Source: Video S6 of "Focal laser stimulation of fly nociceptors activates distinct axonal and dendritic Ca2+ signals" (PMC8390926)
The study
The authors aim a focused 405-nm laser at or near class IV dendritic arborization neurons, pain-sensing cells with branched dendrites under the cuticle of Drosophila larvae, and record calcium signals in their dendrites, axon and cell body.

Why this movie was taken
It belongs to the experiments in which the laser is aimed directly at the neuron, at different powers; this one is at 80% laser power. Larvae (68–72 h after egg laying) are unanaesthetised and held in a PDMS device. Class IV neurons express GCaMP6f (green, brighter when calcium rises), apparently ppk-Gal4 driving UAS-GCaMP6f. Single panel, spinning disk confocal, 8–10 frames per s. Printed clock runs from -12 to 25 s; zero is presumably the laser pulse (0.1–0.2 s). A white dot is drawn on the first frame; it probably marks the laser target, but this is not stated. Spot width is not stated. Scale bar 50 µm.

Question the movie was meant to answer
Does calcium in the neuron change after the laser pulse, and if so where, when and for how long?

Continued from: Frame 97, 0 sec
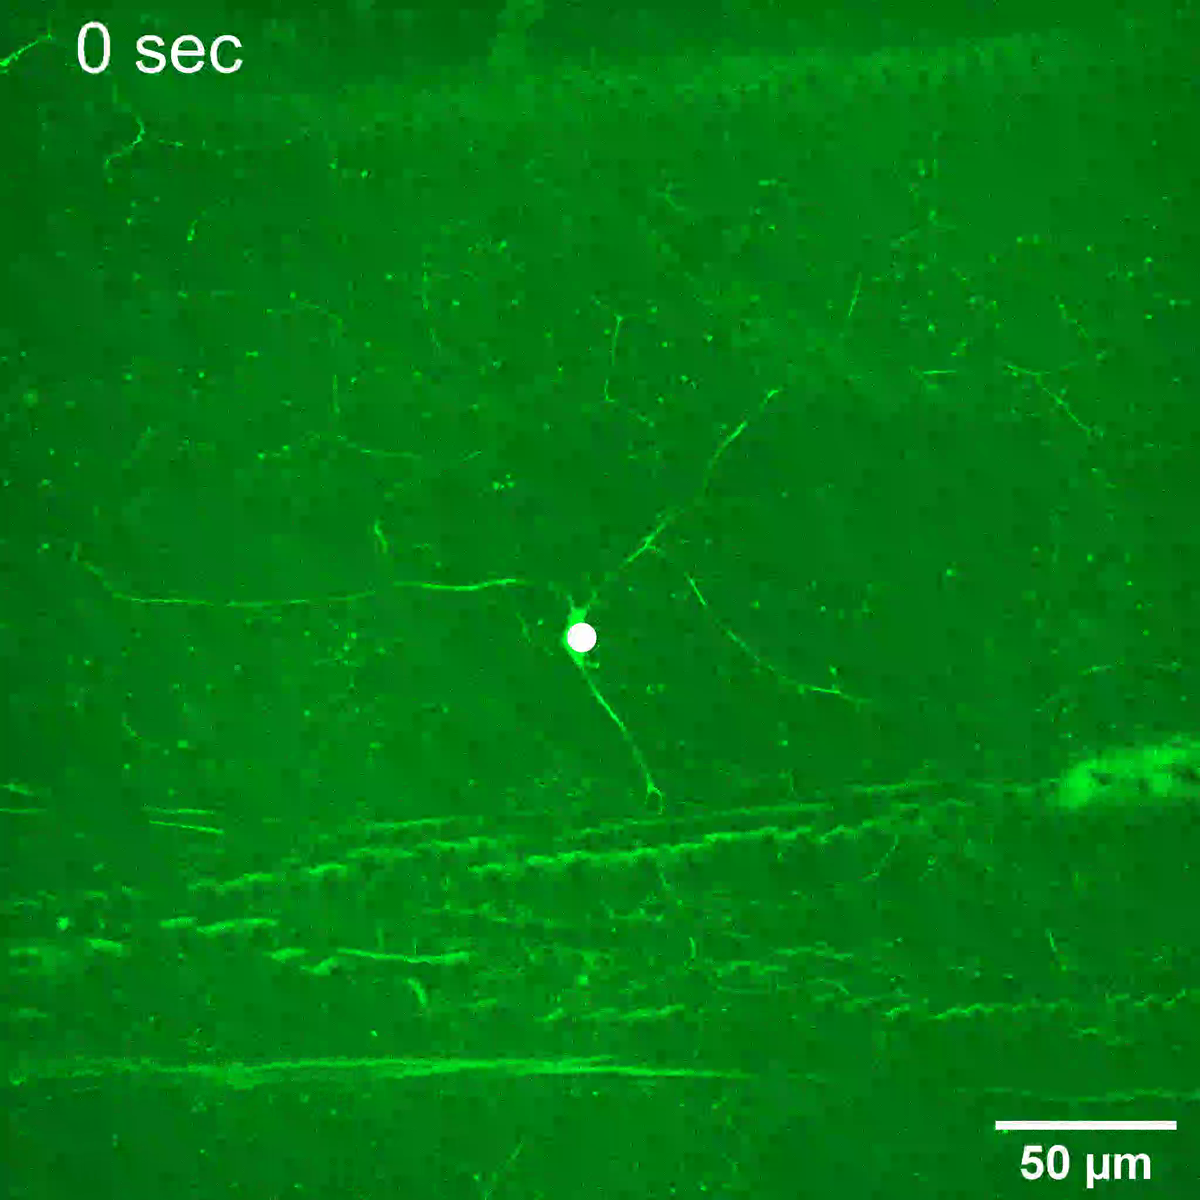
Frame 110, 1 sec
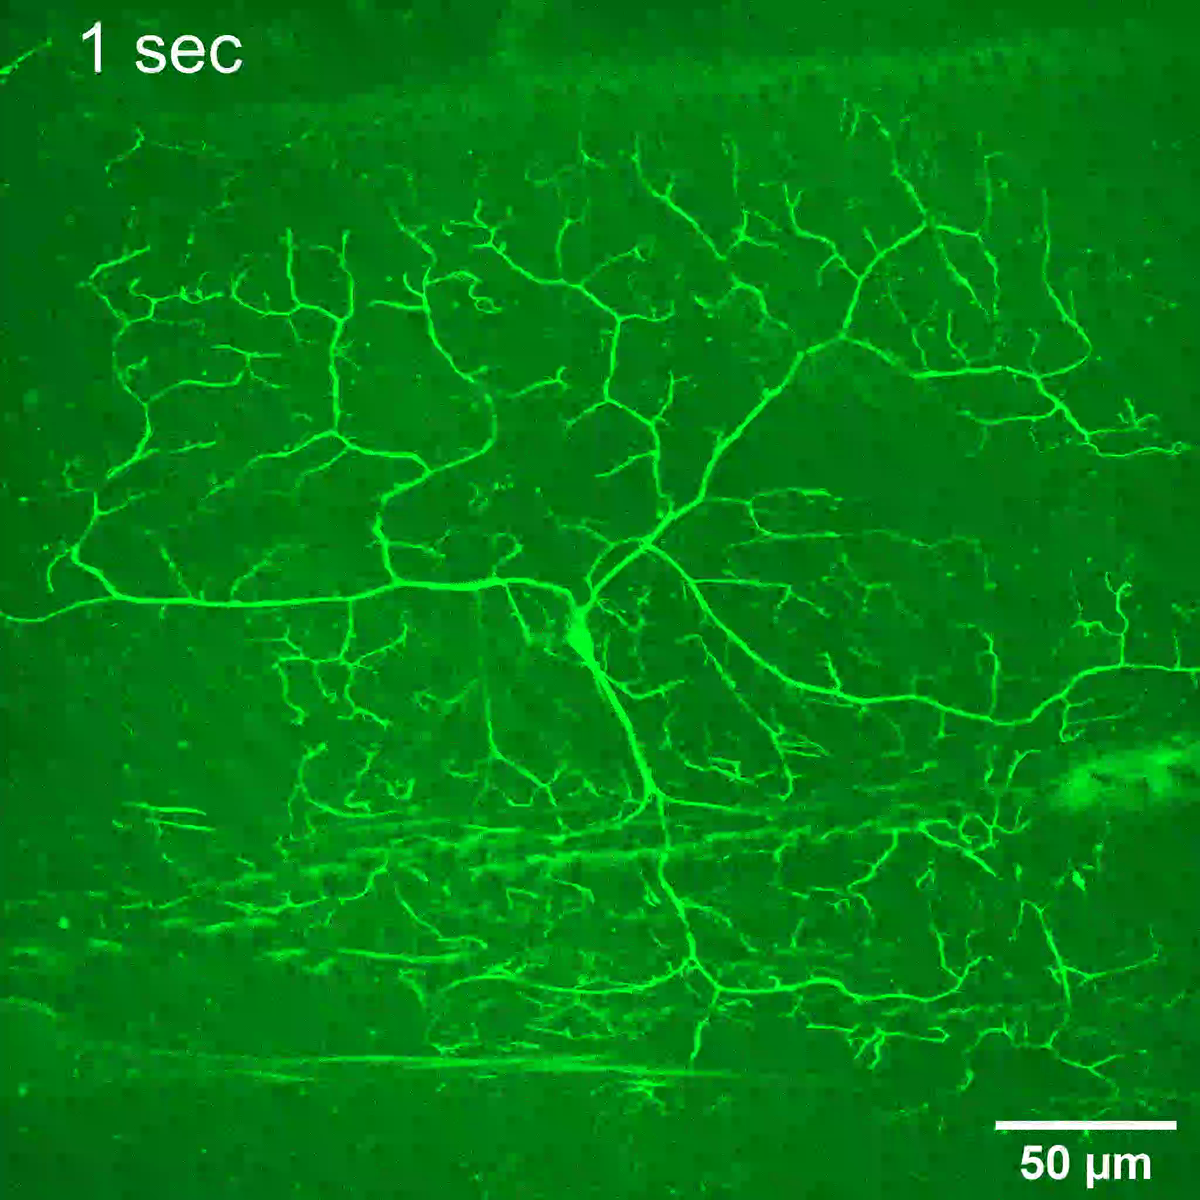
The laser pulse arrives and the neuron answers with a cell-wide calcium rise. Light fills the whole field for a single frame within the clock's zero second, and the mark then vanishes. In the very next frame, about 0.1 s later, GCaMP6f is brighter in all three main dendrites and in branches more than 150 µm from the soma; the signal then climbs for about a second until even fine twigs stand out. Near and far branches rise together with no travelling front, and calcium diffusing from the soma could not cover that distance so fast. Depolarisation probably spreads through the arbor and opens voltage-gated calcium channels locally: in other work, heating the soma raises calcium in proximal and distal dendrites at once, and this needs L-type channels (PMC4786431). The cuticle folds and the distant patch do not brighten beyond their level before the pulse, so this is not a focus or illumination change.

The soma around the target instead goes darker than it was at rest, then refills within about a second. The beam probably bleached GCaMP6f there; a slow calcium rise would not take it below rest.

Within about 0.7 s of the pulse the lower soma and the start of its trunk also shift sideways by about 3-4 µm while the folds hold, perhaps a small muscle twitch or heating of the tissue. A thin process beside the trunk might be the axon, but it cannot be followed.

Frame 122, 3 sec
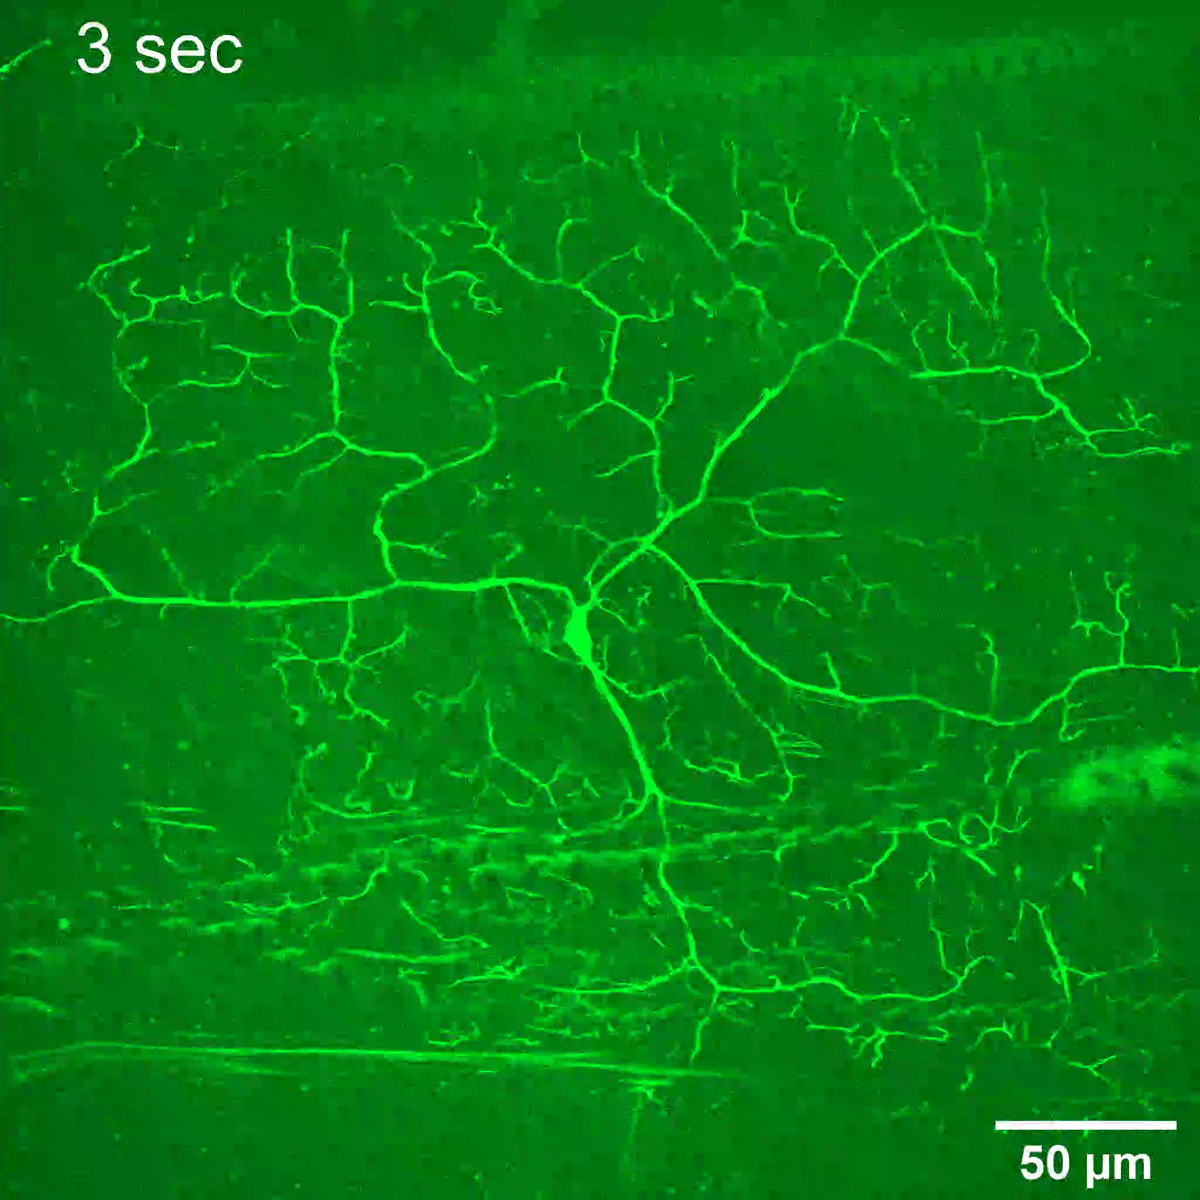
The neuron holds its calcium high across the whole arbor for these two seconds instead of clearing it. The three main dendrites and their distant branches keep nearly the GCaMP6f brightness they reached at 1 s, so the steep rise has given way to a plateau. That outlasts a 0.1–0.2 s pulse many times over. Continued firing or calcium entry could sustain it, but slow extrusion and GCaMP6f's own decay would also prolong the signal.

The soma becomes fuller and more evenly bright, back to about the brightness its exposed part had at rest. This fits unbleached GCaMP6f diffusing in from the dendrites, together with raised calcium.

Some twigs thin or break up, and the arbor loses about a tenth to a seventh of its brightness, but only in the last moments as the background grain changes. The cuticle folds lose about as much, so a calcium decline is not yet established.

The soma and dendrites keep the shifted position they took after the pulse. The long streak straightens and extends at one end, but it also moved before the pulse, so this is not evidence of an escape response.

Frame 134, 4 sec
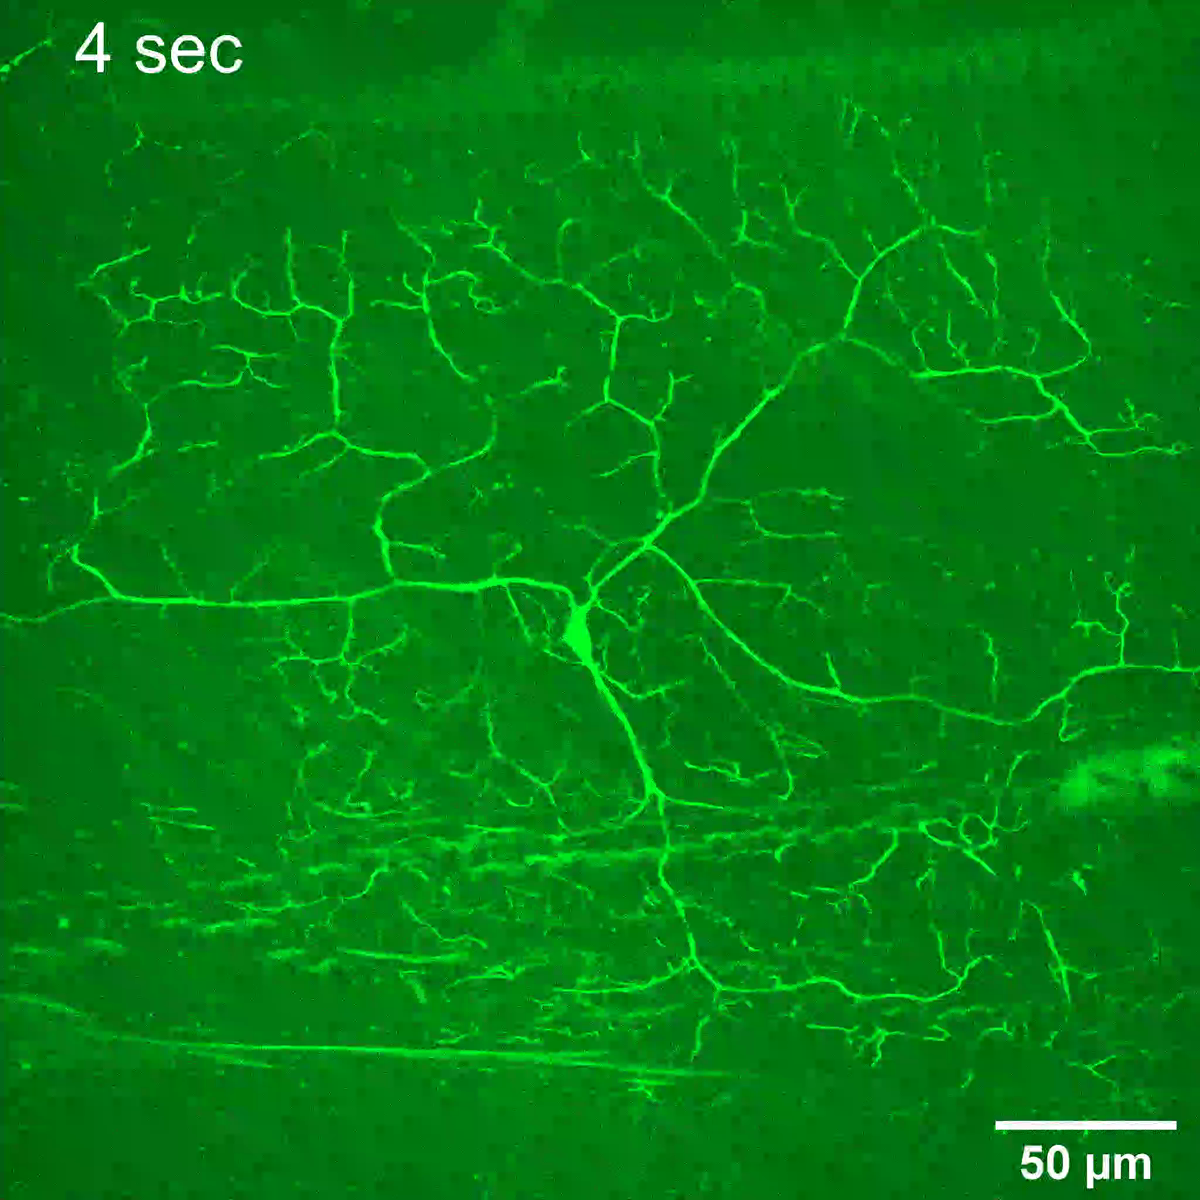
The neuron still holds calcium well above rest about 4 s after the presumed pulse, but its outer arbor may be starting to clear it. The soma and thick proximal dendrites stay bright, while many distal twigs thin or break up and the long dendrites look slightly slimmer. Thin branches could fall first because their large membrane area per volume lets pumps and exchangers remove calcium quickly, whereas the soma and trunks would lag. They also start closer to the detection limit, so an even decline would erase them first.

The loss appears almost all at once at the end, after nearly a second without change, and the cuticle folds soften too. A compression refresh therefore sets its apparent timing, and could equally have hidden a gradual fall, so the plateau I described may be less flat than it looked.

The neuron stays in place; only the long streak bends at one end, so the larva shows no escape movement.

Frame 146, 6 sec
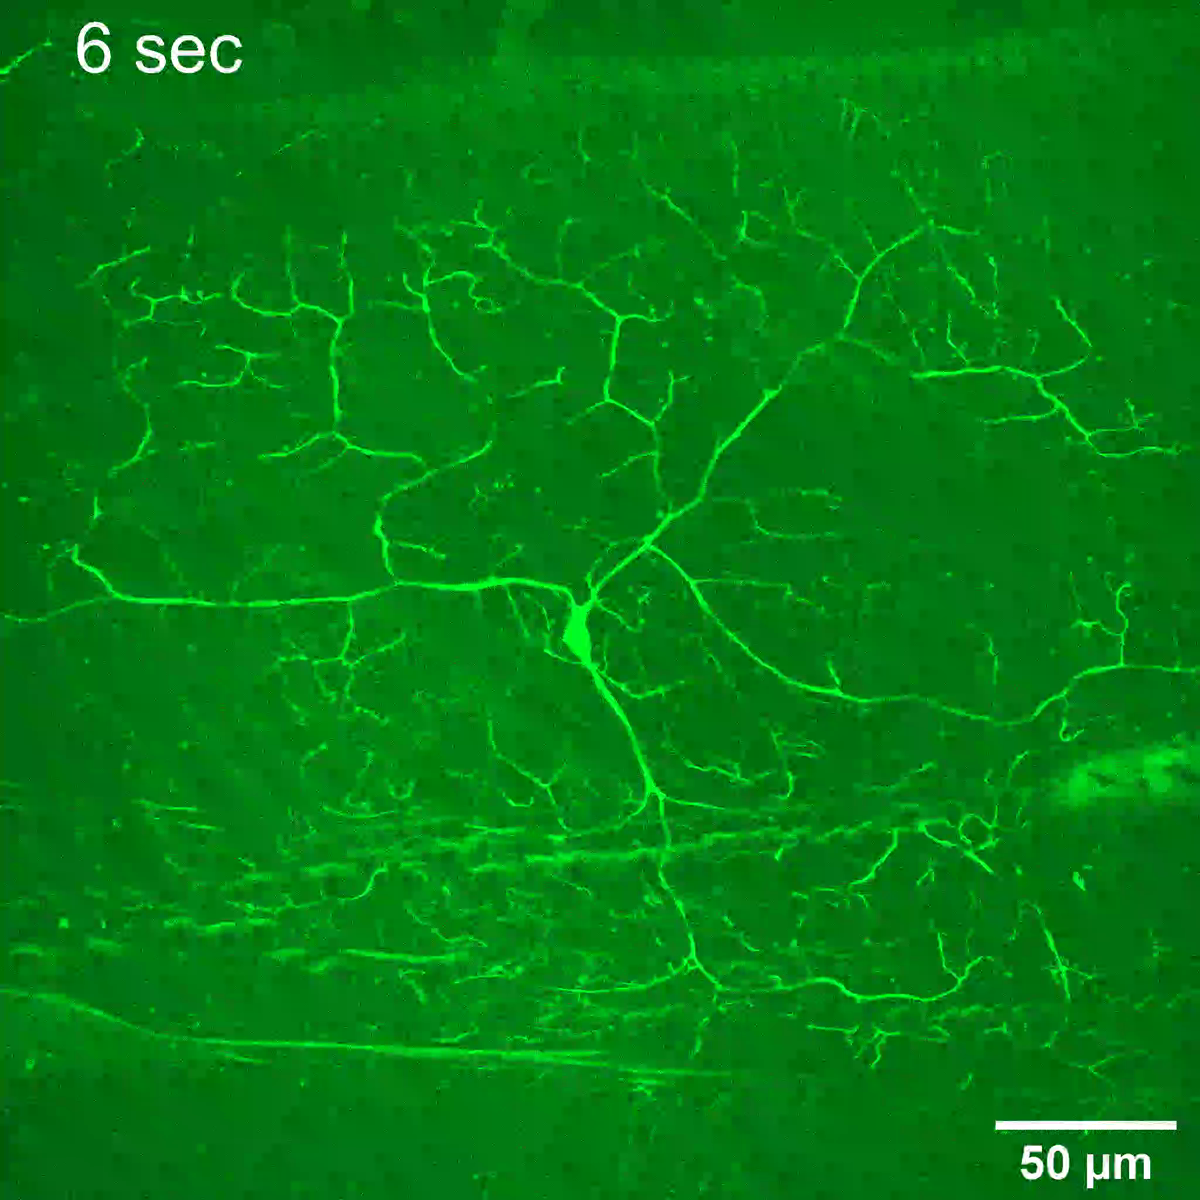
The neuron is now probably clearing calcium from its dendrites. Many distal twigs break up or drop out on all sides of the arbor, and the long dendrites look slimmer. The soma and the trunks next to it stay bright, but both are near the display's ceiling, so a moderate fall there could go unseen. Much of the arbor is still traceable, and recovery is far from complete by 6 s.

The loss again falls in the last moments, after more than a second of near stillness, and some cuticle folds soften with it, so compression still sets the apparent timing. However, this is the second such step in which branches almost only fade, whereas before the pulse fine branches faded and reappeared in a patchwork. The arbor also loses proportionally more than the folds do. That strengthens the case for a gradual decline underneath, probably pumps and exchangers outpacing any remaining calcium entry. Thin twigs disappearing first still need not mean faster clearance there.

The neuron stays in place, with no sign of an escape movement.

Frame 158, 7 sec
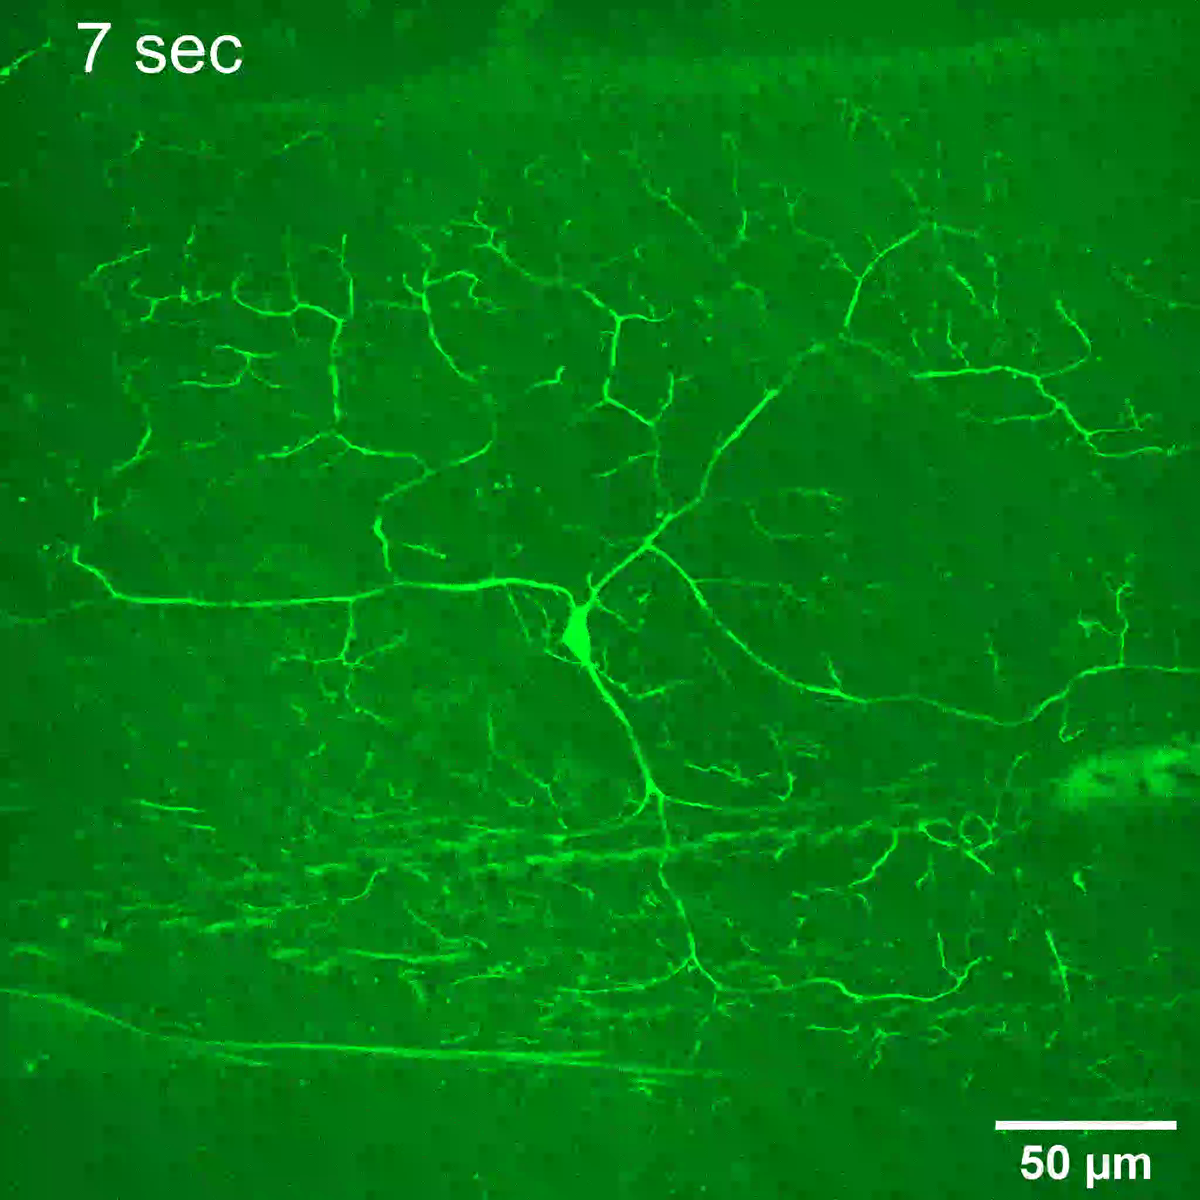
The neuron probably goes on clearing calcium from its dendrites, still slowly. About 7 s after the pulse its arbor has lost roughly half of the GCaMP6f signal it had at 1 s, yet far more of it is traceable than at rest. More twigs thin, fragment or vanish on all sides of the arbor, and a thicker stretch of the forked dendrite, near its outer split, also dims. The fading therefore now reaches beyond the finest branches.

This is the third step in a row in which branches almost only fade. It again arrives at once, after a second of near stillness and with some softening of the cuticle folds, so compression still exaggerates it and hides the true time course. Bleaching or focus drift adds to the fading, because the folds and the autofluorescent patch have dimmed slowly since before the pulse. They have lost much less than the arbor since 1 s, however, so falling calcium remains the main explanation.

The soma stays evenly bright but near the display's ceiling, so its calcium cannot be followed here.

